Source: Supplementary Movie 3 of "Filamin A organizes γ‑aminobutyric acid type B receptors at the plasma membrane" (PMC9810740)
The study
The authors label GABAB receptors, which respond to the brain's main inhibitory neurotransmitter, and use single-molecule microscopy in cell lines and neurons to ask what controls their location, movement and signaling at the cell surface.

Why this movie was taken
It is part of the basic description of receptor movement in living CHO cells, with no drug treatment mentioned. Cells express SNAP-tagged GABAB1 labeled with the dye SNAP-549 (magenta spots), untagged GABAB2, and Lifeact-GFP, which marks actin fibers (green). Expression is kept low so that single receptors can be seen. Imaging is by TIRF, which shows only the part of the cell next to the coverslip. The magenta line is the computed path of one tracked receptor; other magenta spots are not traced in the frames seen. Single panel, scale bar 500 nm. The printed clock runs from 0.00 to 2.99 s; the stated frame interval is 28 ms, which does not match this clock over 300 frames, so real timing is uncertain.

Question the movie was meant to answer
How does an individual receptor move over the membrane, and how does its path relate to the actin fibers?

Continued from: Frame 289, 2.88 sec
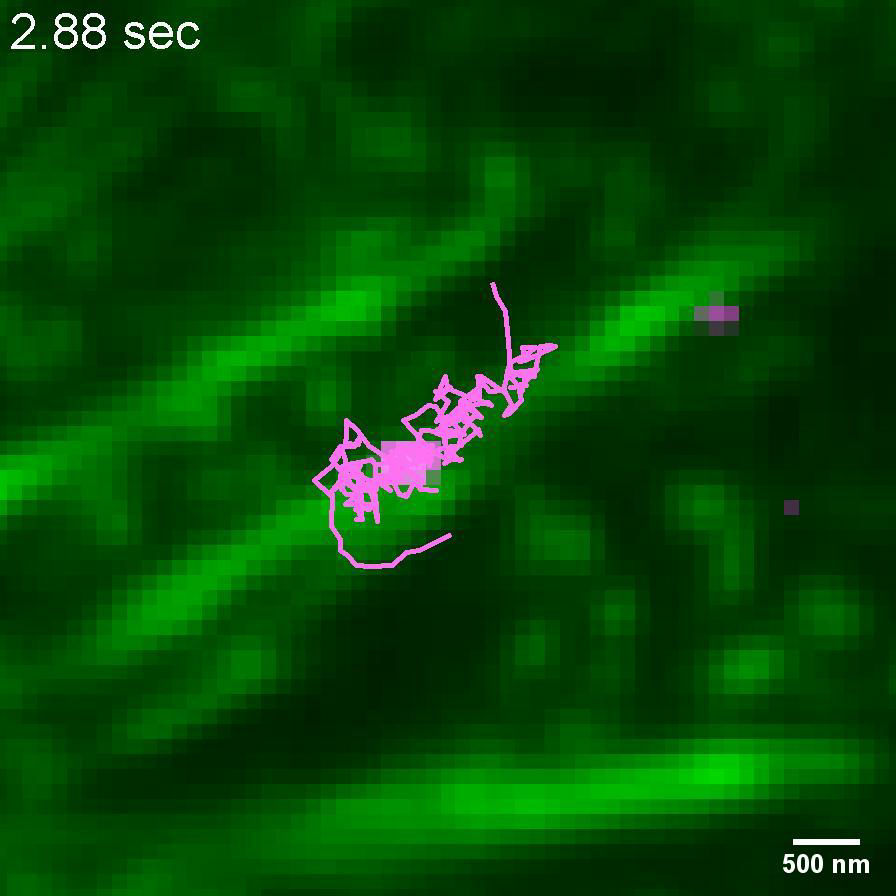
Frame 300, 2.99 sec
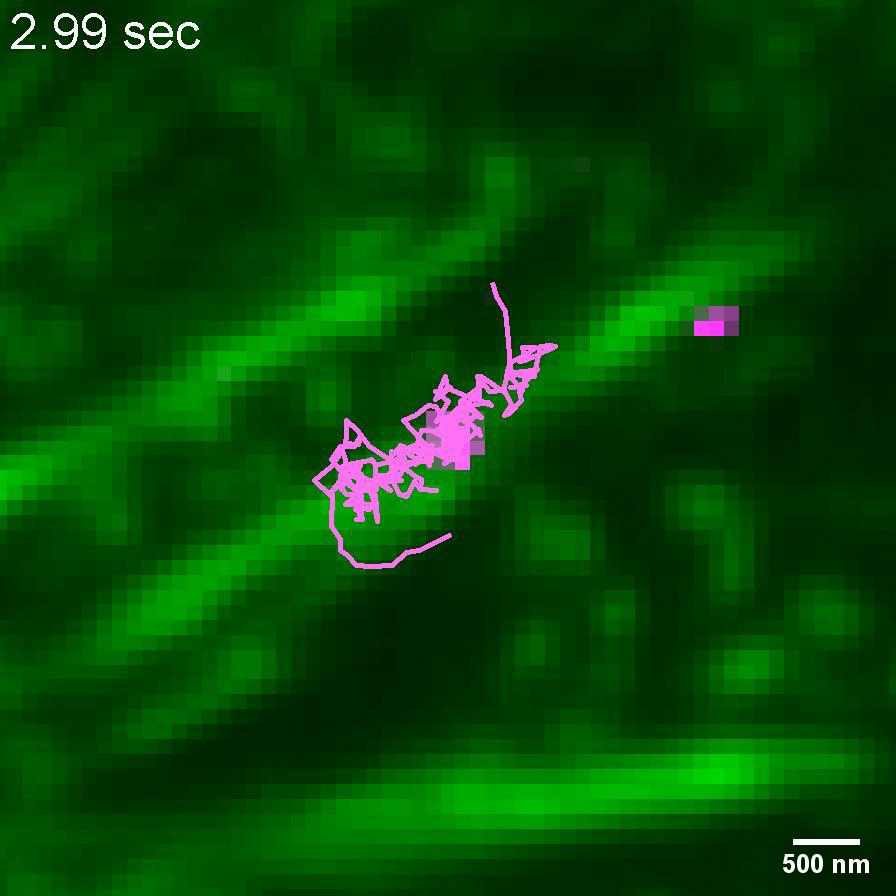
The tracked receptor keeps moving along the middle bundle and returns to the edge of its second holding zone. It drifts roughly 350 nm over about half a dozen frames, then jitters within about 200 nm over old ground until the movie ends. This leg looks like gradual diffusion, unlike the quick jump out of the last patch, so the movie does not separate hopping between actin corrals from repeated weak binding.

Taken together, this receptor keeps diffusing but revisits a few patches, in a territory roughly 2 µm long and well under 1 µm wide that runs along the bundle. Once it has crossed onto the fiber, its movement along the bundle keeps growing with time as free diffusion would, while its movement across levels off at about 0.2 µm within some fifteen frames. A free walk with the same steps would usually spread nearly three times wider. That suggests the actin cortex channels it without transporting it, although one molecule cannot prove this and no step perturbs actin.

The receptor farther along the bundle flares and dims about one fixed point, still apparently held.

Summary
GABAB receptors reach the surface as GABAB1-GABAB2 pairs and diffuse in the plasma membrane, where cortical actin can fence or tether them. The tracked receptor starts on one flank of an actin bundle and, between 0.00 and about 0.11 s, makes its freest run, along the flank and then onto the fiber. By 0.39 s it is folding its path over the bundle, and by 0.48 s it jitters within about 100 nm. It slips back, then runs about 600 nm along the bundle, explores a second zone to 0.86 s, advances to about 1.13 s and turns back by 1.17 s. At 1.20 s a faint second path meets it, without proof of pairing. It re-enters the second zone by 1.48 s, returns to the broadened part of the bundle by 1.94 s and stays to 2.75 s. One step of about 320 nm, the largest of the movie, then takes it to the bundle's flank; by 2.88 s it rejoins the fiber farther along and ends at the second zone's edge. A neighbor farther along the bundle stays at one point throughout. The printed clock is not real time: sister movies with the same stated 28 ms interval print 67 ms per frame. At 28 ms the movie lasts about 8.4 s and the receptor diffuses at about 0.1 µm²/s.

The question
Partly answered. This receptor diffuses unevenly, alternating short runs with temporary confinement in patches a few hundred nanometers wide, and reversals argue against transport. Its tightest stays are more compact than about 99% of simulated random walks with the same overall mobility, even when the whole movie is searched. After it crosses onto the bundle, movement across the bundle levels off near 0.2 µm while movement along it grows as free diffusion would, giving a territory about 2 µm long. It crosses the fiber early, so the bundle is not an absolute wall. The cause is not shown. In other cells, permeable actin fences transiently confine Kv channels (PMC5500227), and an actin-binding linker, filamin B, retains another G protein-coupled receptor at the surface (PMC10300261); corrals and weak binding both fit here. The actin layer is one still image, the fine cortex is unresolved, actin is not perturbed, and only one receptor, probably a chosen example, is well traced.

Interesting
After its early crossing, the receptor almost never passes back over the bundle's axis. At 2.12 s it darts about 200 nm beyond it for one frame and returns at once, and it never regains its starting ground, although it repeatedly visits the opposite flank. The bundle could be a leaky barrier that is rarely crossed. Confidence is low to moderate, from one molecule. Count crossings across many tracks against simulated random walks, then repeat after latrunculin.

The neighboring receptor scatters only about 20 nm per axis around one point, with no drift, while the tracked one roams beside the same bundle. It could sit in a clathrin-coated pit, on a scaffold or at an adhesion, or be dye stuck to the coverslip. Restraint is fairly certain, its cause unknown. Co-image clathrin, filamin and adhesion markers, and label cells lacking SNAP-GABAB1.

At 1.17-1.20 s, a faint path runs from the gap into the tracked receptor. This could be an encounter between receptors, which are known to form tetramers (PMC8807474), but no compact spot follows that path and no sustained rise in signal follows, so mistaken linking of flickering signal is more likely. Two-color SNAP labeling could test whether such meetings produce lasting joint movement, compared with a monomeric membrane control.

